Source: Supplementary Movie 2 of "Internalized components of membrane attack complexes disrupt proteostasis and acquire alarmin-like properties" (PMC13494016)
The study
The authors treat cultured human umbilical vein endothelial cells (HUVECs) with PRA, pooled sera from sensitised transplant candidates. Its antibodies and complement deposit membrane attack complexes on the cells without killing them. They ask how the cells handle C9, one component of these complexes.

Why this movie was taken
It is a live-cell view of C9 together with ZFYVE21, a protein known from earlier work to associate with endosomes. The HUVECs stably carry ZFYVE21-GFP and were given PRA containing C9 labelled with the far-red dye AF647. The panels carry no channel labels; from the colours and methods, left to right they are probably ZFYVE21-GFP (green), C9-AF647 (shown red), the merge, and only the signal where the two overlap. The thin line appears to be a cell outline. The printed clock runs from 0 to 1080 s over 10 frames, about 120 s apart if evenly spaced. The delay between adding PRA and 0 s is not stated, and there is no scale bar.

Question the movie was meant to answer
How are the ZFYVE21 and C9 signals distributed in the cell, and does their spatial relation change over time?

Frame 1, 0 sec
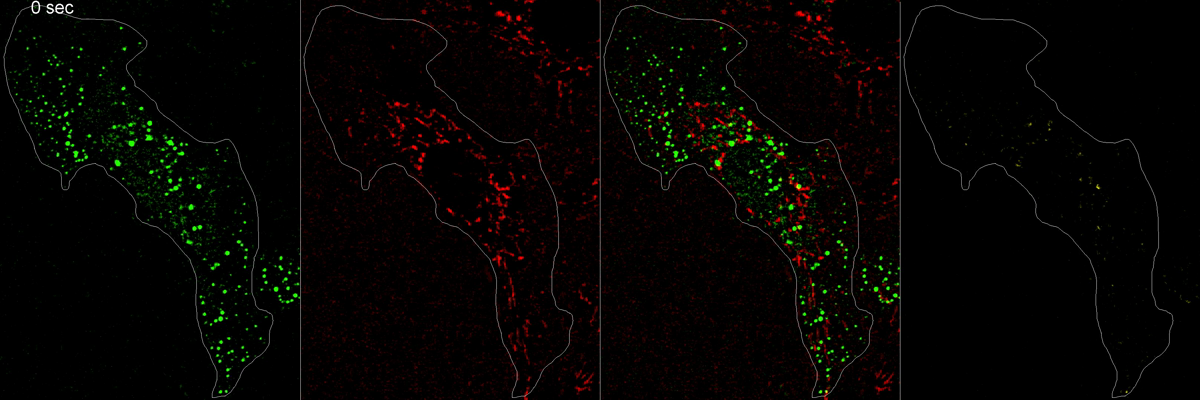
Endothelial cells survive a complement attack partly by clearing it from their surface. Antibodies in PRA bind the cell and activate complement, and C9 joins the growing complex to complete the membrane attack complex. Earlier work shows that endothelial cells internalise these complexes into Rab5 endosomes, where ZFYVE21, whose FYVE domain binds the endosomal lipid PI3P, is stabilised and supports inflammatory signalling (PMC6529429). The movie asks whether C9 stays with ZFYVE21 compartments, meets them briefly or goes elsewhere.

At clock 0, the two proteins already occupy largely separate structures. ZFYVE21 sits on round puncta throughout the outlined cell, as expected for endosomal vesicles, with larger ones in the middle and finer, dimmer signal among them. C9 instead forms short rods and threads, gathered on either side of a C9-poor central region, probably the nucleus, and running along the narrow extension. These could be tubular endosomes, an elongated organelle such as mitochondria, or complexes still at the surface; the frame cannot decide. Neighbouring cells carry C9 too, so deposition is not peculiar to this cell.

Several ZFYVE21 puncta abut C9 rods, but true overlap is limited to one bright spot and scattered specks. About 7% of the ZFYVE21 signal around the nucleus lies on C9, no more than when one pattern is displaced slightly against the other (about 8%). Chance crowding would therefore suffice, although single contacts could still be real.

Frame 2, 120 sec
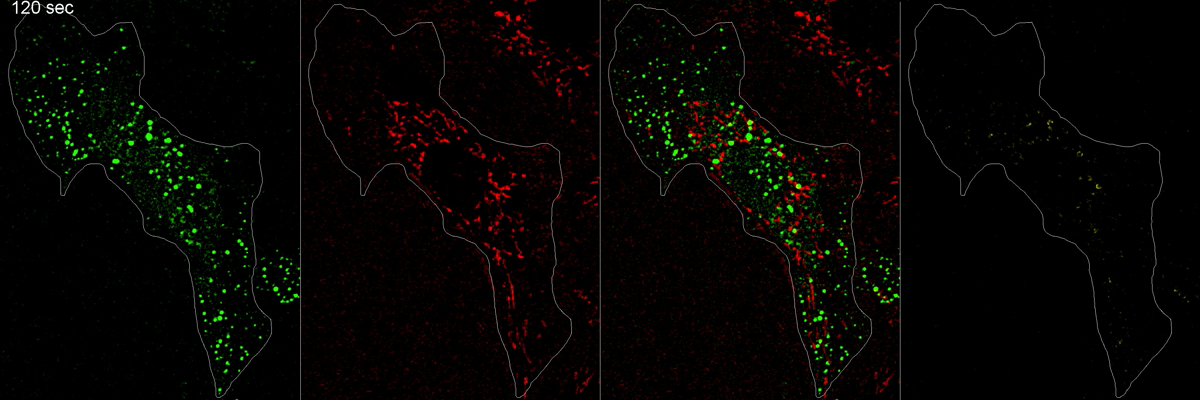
The cell keeps ZFYVE21 and C9 in largely separate compartments over these two minutes, and both keep nearly the same arrangement. Large ZFYVE21 puncta that can be matched shift by only about a quarter of their diameter, as expected if big endosomes are tethered or crowded. The C9 threads change some bends and neighbours, but their overall pattern is conserved at least as well as that of ZFYVE21, on either side of the C9-poor centre and along the extension. A slow organelle, tubular endosomes and surface deposits therefore all remain possible.

One large ZFYVE21 punctum beside the C9 cluster nearer the extension keeps its overlap with C9 in both frames. That contact may be stable, although it could have broken and re-formed unseen, and two nearly still structures stacked in depth would look the same. On the far side of the probable nucleus, a second large punctum gains C9 overlap along its edge. Overlap elsewhere remains sparse. C9 signal rises by about a fifth here and in the neighbouring cells alike, so some of the extra overlap may reflect brightness or focus, not transfer of C9.

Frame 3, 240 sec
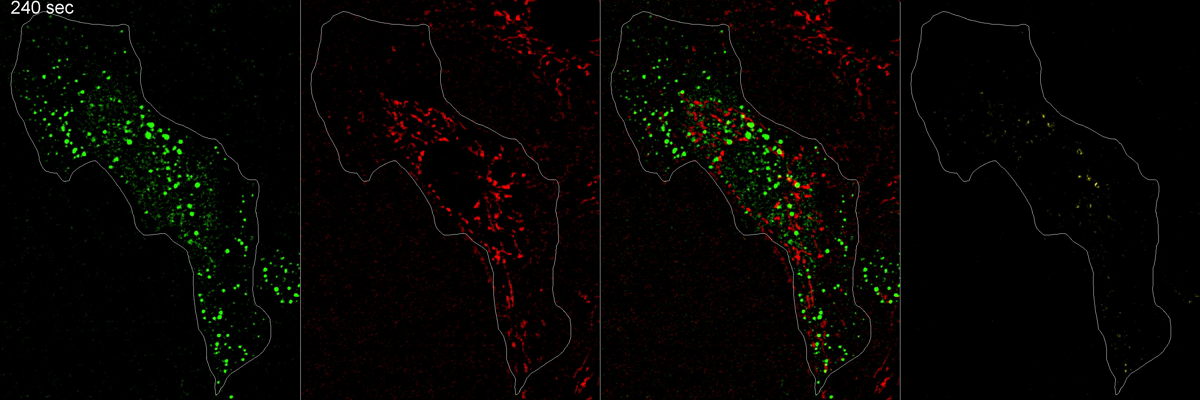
The cell keeps most ZFYVE21 and C9 apart, but one contact now looks durable. The large ZFYVE21 punctum beside the C9 cluster nearer the extension overlaps C9 for a third frame, and overlap just next to it is brighter. Tethering or local exchange is possible, but because endosomes and C9 threads both hardly move, two signals stacked by chance would also stay together.

The cell also shows more C9 in that cluster, about 15% above two minutes ago, while C9 in the neighbouring cell does not rise. Its C9 structures may be gathering there, or more of them may have come into focus.

Nearby, an elongated ZFYVE21 structure is replaced by two separate round puncta. Endosome fission would give this, but so would two adjoining vesicles drifting apart between samples. Along the base of the extension, the longest C9 thread persists with a second strand beside it, so the elongated C9 compartment is still intact there.

The traced margin has drawn in at the shoulder and its small spike is shorter, yet some C9 at the extension tip lies outside the line, so the tracing is imprecise. The large puncta near the C9-poor centre largely hold their arrangement, which argues against whole-cell contraction.

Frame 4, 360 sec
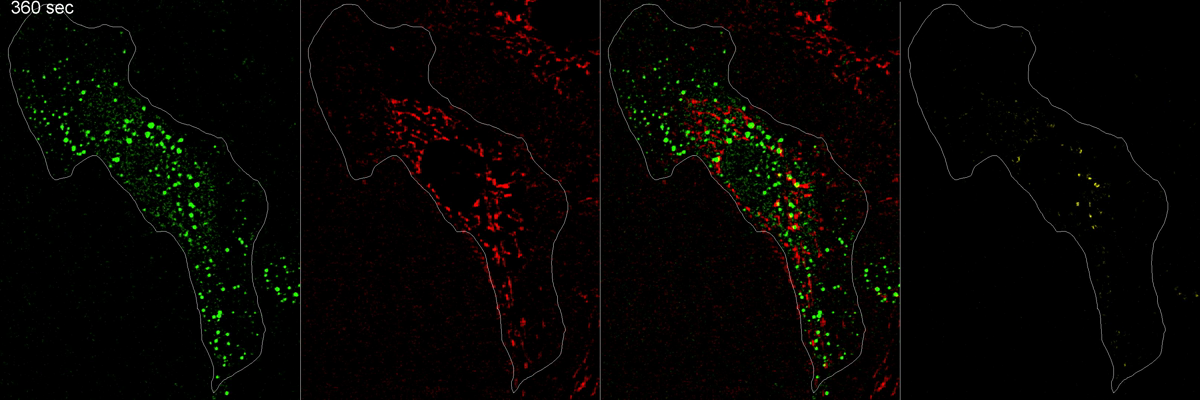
The cell now brings more ZFYVE21 compartments into contact with C9, mostly on the side of the probable nucleus nearer the extension, where the overlap almost doubles in two minutes. The durable punctum overlaps C9 for a fourth frame, and several puncta between it and the extension, which mostly lay next to C9 two minutes ago, now share signal with it. A punctum on the opposite side of the C9-poor centre also overlaps a C9 rod at its edge. Most of these puncta have moved little, but one near the extension has apparently shifted by more than its own diameter onto its C9 rod, so endosomes as well as C9 structures probably close these gaps. That fits docking or the start of transfer, but stacking in depth remains possible, and most of both proteins still lie apart. The C9 cluster there has also grown denser, which raises the chance of accidental overlap.

The longest C9 thread at the base of the extension is now shorter and more broken, which could be reversible bending, focus change or real division. ZFYVE21 in the broad end drops by about a quarter while it is steady in the extension, so bleaching alone does not explain it.

The outlined margin now bulges where the shoulder was, so the earlier drawing-in was not sustained; this may be ruffling or imprecise tracing.

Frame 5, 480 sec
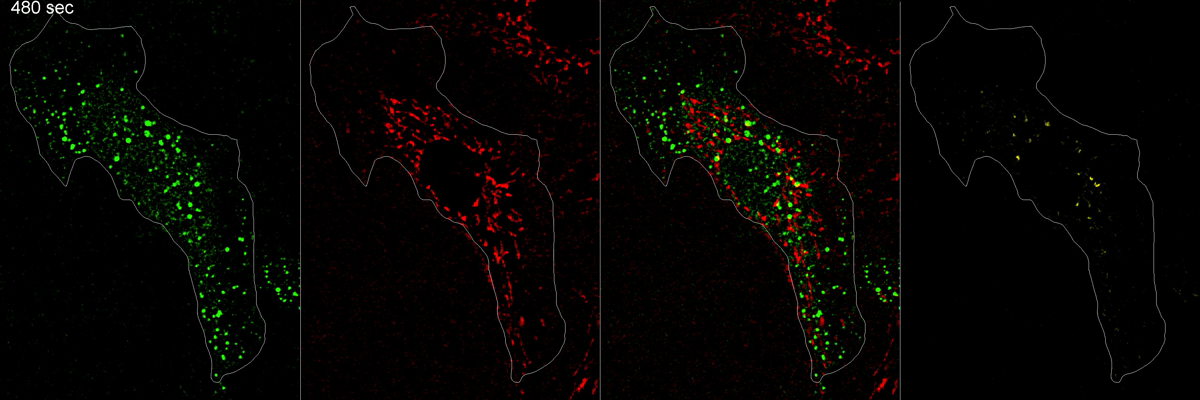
The cell now forms contacts between ZFYVE21 compartments and C9 on the far side of the probable nucleus, where overlap more than doubles, while some made two minutes ago nearer the extension weaken. On the far side, a large punctum that briefly shared C9 signal at 120 s and lay mostly beside a C9 thread at 360 s shares it again, a few smaller puncta overlap nearby threads, and the edge contact seen at 360 s persists and looks stronger. Nearer the extension, the durable punctum keeps its C9 for a fifth frame and slightly gains, but several neighbours lose a quarter to half of their overlap, and the punctum closest to the extension is no longer evident, although C9 remains there.

I had read the earlier gain as concentrated nearer the extension; it now looks more like turnover of individual contacts, a few lasting and others brief. That fits C9 structures and endosomes nudging together and apart better than steady transfer, although focus shifts could mimic some changes. C9 in the far-side cluster has itself become more abundant in the focal plane, so crowding contributes too. Most of both proteins still lie apart.

The outlined bulge has drawn in again, consistent with a fluctuating margin or variable tracing.

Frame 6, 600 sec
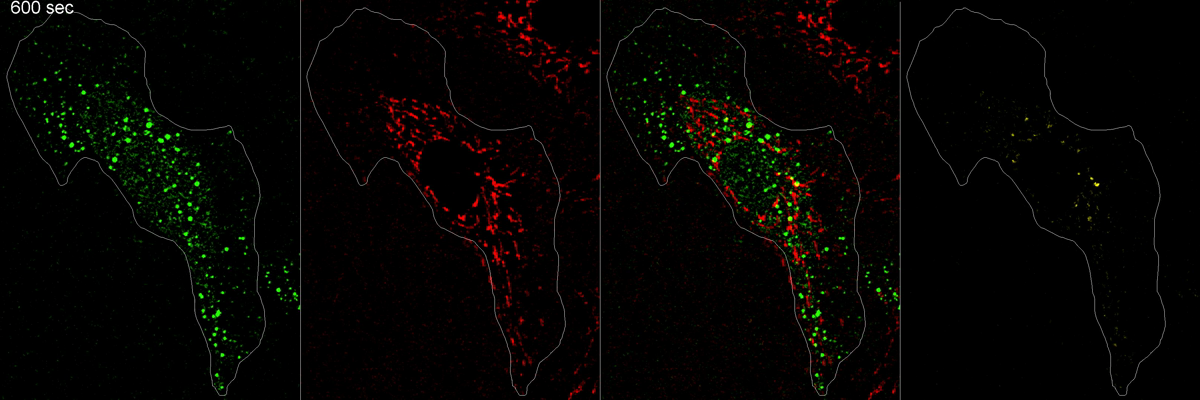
The cell loses nearly half of the ZFYVE21–C9 overlap it had just gained on the far side of the probable nucleus, while the durable contact nearer the extension persists for a sixth frame and is at its brightest so far. On the far side, the large punctum that shared C9 signal at 480 s and the edge contact each lose more than half of their overlap, although both puncta and the adjacent C9 remain. Two smaller far-side contacts strengthen meanwhile. Because these puncta stay nearly in place, small shifts of C9 structures or of focus could account for the loss. Complete delivery of C9 into those endosomes would be expected to leave C9 signal there, so this leans toward brief apposition, but not securely.

The durable site keeps C9 strands around its punctum, consistent with tethering or stable stacking; one site cannot show a general mechanism. Below it, the lower of the two puncta that replaced the elongated structure at 240 s roughly doubles its overlap, and the pair has kept separating, to almost twice its first spacing. That fits two independent vesicles by now.

C9 elsewhere remains mainly as threads around the C9-poor centre and along the extension, apart from most ZFYVE21. The outlined shoulder bulges again, so it still shows no sustained retraction.

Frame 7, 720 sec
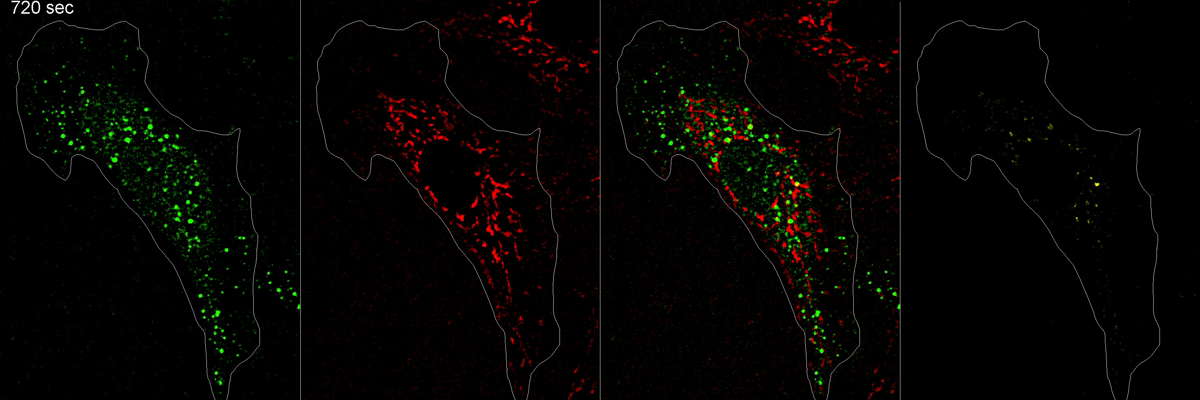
The cell keeps most ZFYVE21 and C9 apart, and individual contacts continue to rise and fall. On the far side of the probable nucleus, the large punctum that had lost more than half of its overlap by 600 s regains a little, while barely changing position, and another large punctum at the nuclear border gains C9 clearly. Near the extension, a new contact appears at the nuclear border while the lower punctum of the separating pair loses most of its own. Such exchange supports repeated, local apposition over progressive delivery, although small focus shifts could produce the same alternation.

The durable site nearer the extension overlaps C9 for a seventh frame, still joined to C9 strands, whereas overlap just beside it is weaker. This again suggests a lasting contact among brief ones.

The larger change is in the broad end, where ZFYVE21 signal drops by about 40% while it holds around the nucleus. Endosomes may be moving inward or losing ZFYVE21 there, or that part may be leaving focus. The traced margin has drawn in at the broad end and at the shoulder, but the central puncta hold their arrangement, so this is not contraction of the whole cell.

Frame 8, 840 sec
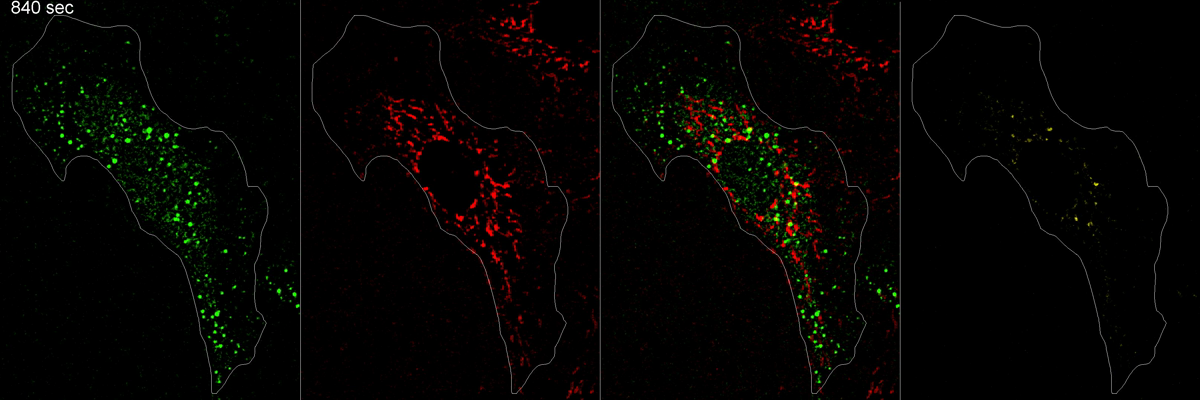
The cell gains ZFYVE21–C9 contacts on both sides of the probable nucleus, without bringing the two populations together overall. At the extension-facing border, two large puncta already beside C9 rods at 720 s nearly hold their positions but now share more signal with C9. On the far side, the large punctum that had regained a little C9 at 720 s almost doubles its overlap, and it now joins smaller puncta below it in an elongated ZFYVE21 structure, as if vesicles were clustering, fusing or being drawn out. The durable site keeps its contact for an eighth frame, still joined to C9 strands, although its overlap is dimmer. Gain at some endosomes alongside weakening at another fits local adjustment of contacts. Stacking in depth could still contribute, and nothing shows progressive C9 delivery.

The traced margin now bulges widely at the shoulder, replacing the spike, with few puncta or C9 threads in the added area. This could be a thin, organelle-poor lamella spreading. On the opposite side, however, the line now runs over C9 that has barely moved, so either the edge drew in to it or the tracing is imprecise.

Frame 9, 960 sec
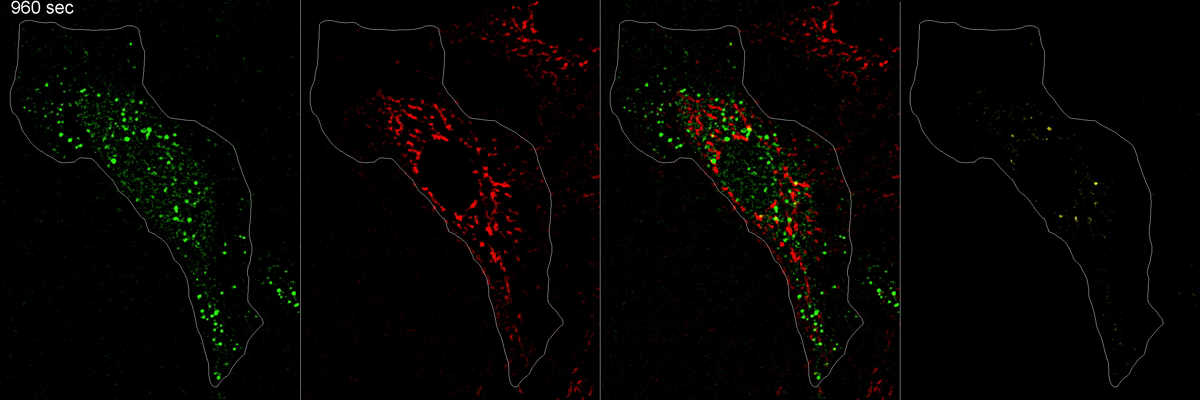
The cell loses over a quarter of its ZFYVE21–C9 overlap in these two minutes, on both sides of the probable nucleus, although the C9 clusters there do not thin out overall. Of the two puncta that gained C9 signal at 840 s by the extension-facing border, one stays put and keeps most of its overlap. The other shifts by about its own diameter off the C9 rod beneath it and loses more than half of its shared signal, while the rod hardly moves, so here the endosome apparently does the moving. Close by, a small ZFYVE21 spot now coincides with a C9 rod that showed little overlap before. On the far side, the large punctum keeps its C9 as its ZFYVE21 patch broadens with neighbouring vesicles, but several smaller contacts fade.

The durable site persists for a ninth frame, still joined to C9 strands but weaker again, as its ZFYVE21 punctum is dimming and not because its C9 has gone. Tethering and stable stacking in depth both remain possible.

The traced shoulder has drawn in and the notch on the opposite side has smoothed out, while the central organelles barely move, so the wide bulge was not sustained spreading.

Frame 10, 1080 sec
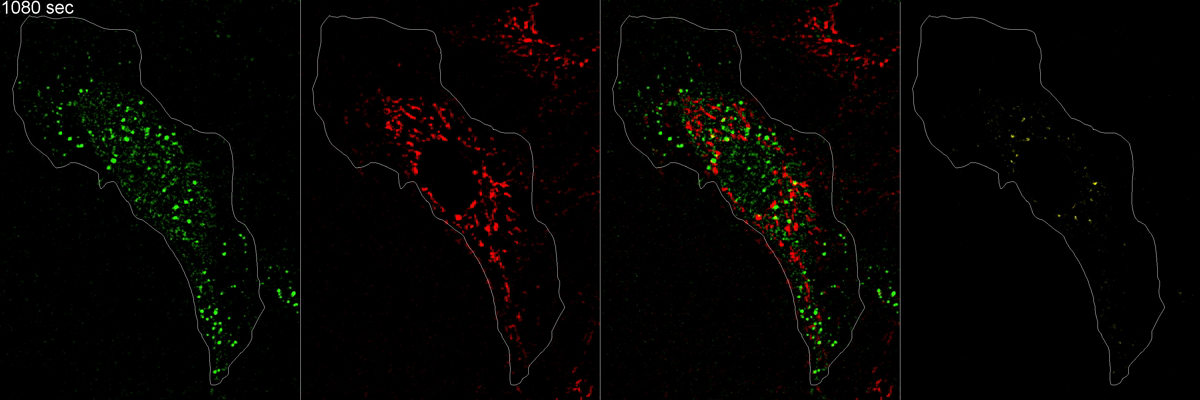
The cell ends the movie with most ZFYVE21 and C9 still on separate structures, while individual contacts keep changing. On the far side of the probable nucleus, the large punctum at the edge of the C9 cluster loses the bright overlap it had at 960 s. C9 remains beside it, but its ZFYVE21 patch has shrunk to about a third, so the endosome has dispersed, lost ZFYVE21 or left the focal plane. Two other far-side puncta, one within the cluster and one at the nuclear border, gain clear overlap with scarcely any movement. Such opposing changes fit brief, repeated apposition, though small focus shifts could contribute.

The durable site keeps its C9 for a tenth frame, still joined to C9 strands. It has moved only with the cell, so tethering and a stable stack cannot be told apart. Over 18 minutes, ZFYVE21 endosomes do not progressively fill with C9, and their overlap is still no more than crowding around the nucleus would give. C9 stays in rods and threads around the C9-poor centre. This favours a separate elongated compartment, perhaps mitochondria, but needs an organelle marker; delivery before recording is not excluded.

The traced shoulder and opposite notch change again over nearly stationary organelles, showing no sustained shape change.

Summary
Antibodies in PRA activate complement on endothelial cells, and C9 completes the membrane attack complexes. Earlier work shows that the cells internalise these complexes into Rab5 endosomes, where ZFYVE21 is stabilised and supports signalling (PMC6529429). At 0 s, this cell already holds the two proteins mostly apart: ZFYVE21 on round, endosome-like puncta, C9 in rods and threads beside a C9-poor centre, probably the nucleus, and along the extension. Overlap then roughly doubles to 480 s, mainly nearer the extension (360 s), then on the far side (480 s). It stays raised, with contacts turning over, until 840 s and falls by over a quarter at 960 s. Over the same time C9 in the two perinuclear clusters rises by more than half, mostly by 720 s, so the threads crowd the nucleus more densely. The neighbouring cell's C9 fluctuates and ends less changed. One punctum nearer the extension overlaps C9 in all ten frames, a tethered contact or a stable stack. Small movements of C9 structures and endosomes probably make and break the others. The changing outline shows no sustained contraction or spreading.

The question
Partly. ZFYVE21 occupies mainly round puncta across the cell, and C9 mainly elongated structures around the probable nucleus and along the extension. Most of both remain apart from 0 to 1080 s. Their relation changes locally: contacts are sparse at 0 s, most evident at 360–840 s, then fewer. But the overlap never exceeds what slightly displaced patterns give, because both signals crowd around the nucleus; by the same measure, Rab5 and pHrodo-labelled C9 in the paper's other movie overlap three to five times more than chance. The authors describe ZFYVE21–C9 vesicle colocalisation over time; this cell supports individual contacts, not general colocalisation or progressive filling of endosomes. Contact, transfer and stacking in depth cannot be separated at two-minute sampling, the C9 compartment is unidentified, and delivery before 0 s is possible.

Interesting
First, a neighbouring cell carries C9 threads with almost no visible ZFYVE21-GFP. Thread formation probably does not need the tagged protein, though endogenous ZFYVE21 may be present. I am confident of the observation; ZFYVE21 knockout and rescue would test the need.

Second, ZFYVE21 signal in the broad end falls by about three quarters while it barely changes in the extension, and fine signal over the C9-poor centre becomes slightly more evident. Bleaching alone cannot explain a local loss. Endosomes could be moving inward or ZFYVE21 redistributing to smaller vesicles, but a ZFYVE21-positive neighbour also dims, so focus tilt remains possible. Confidence in the loss is high and in its cause low. Faster z-stacks of PRA-treated and untreated cells, with a nuclear dye, would help.

Third, C9 accumulates around the nucleus as threads that keep their length, with no sign of fragmentation, whereas C9 in the Rab5 movie is punctate. pHrodo mainly reports acidic compartments, so the AF647 threads may be a less acidic compartment, such as mitochondria or tubular endosomes, or surface material. Confidence in the increase is moderate, since focus could contribute, and in the organelle low. Co-imaging AF647-C9 with pHrodo-C9 and mitochondrial, tubular-endosome and surface markers would test it.

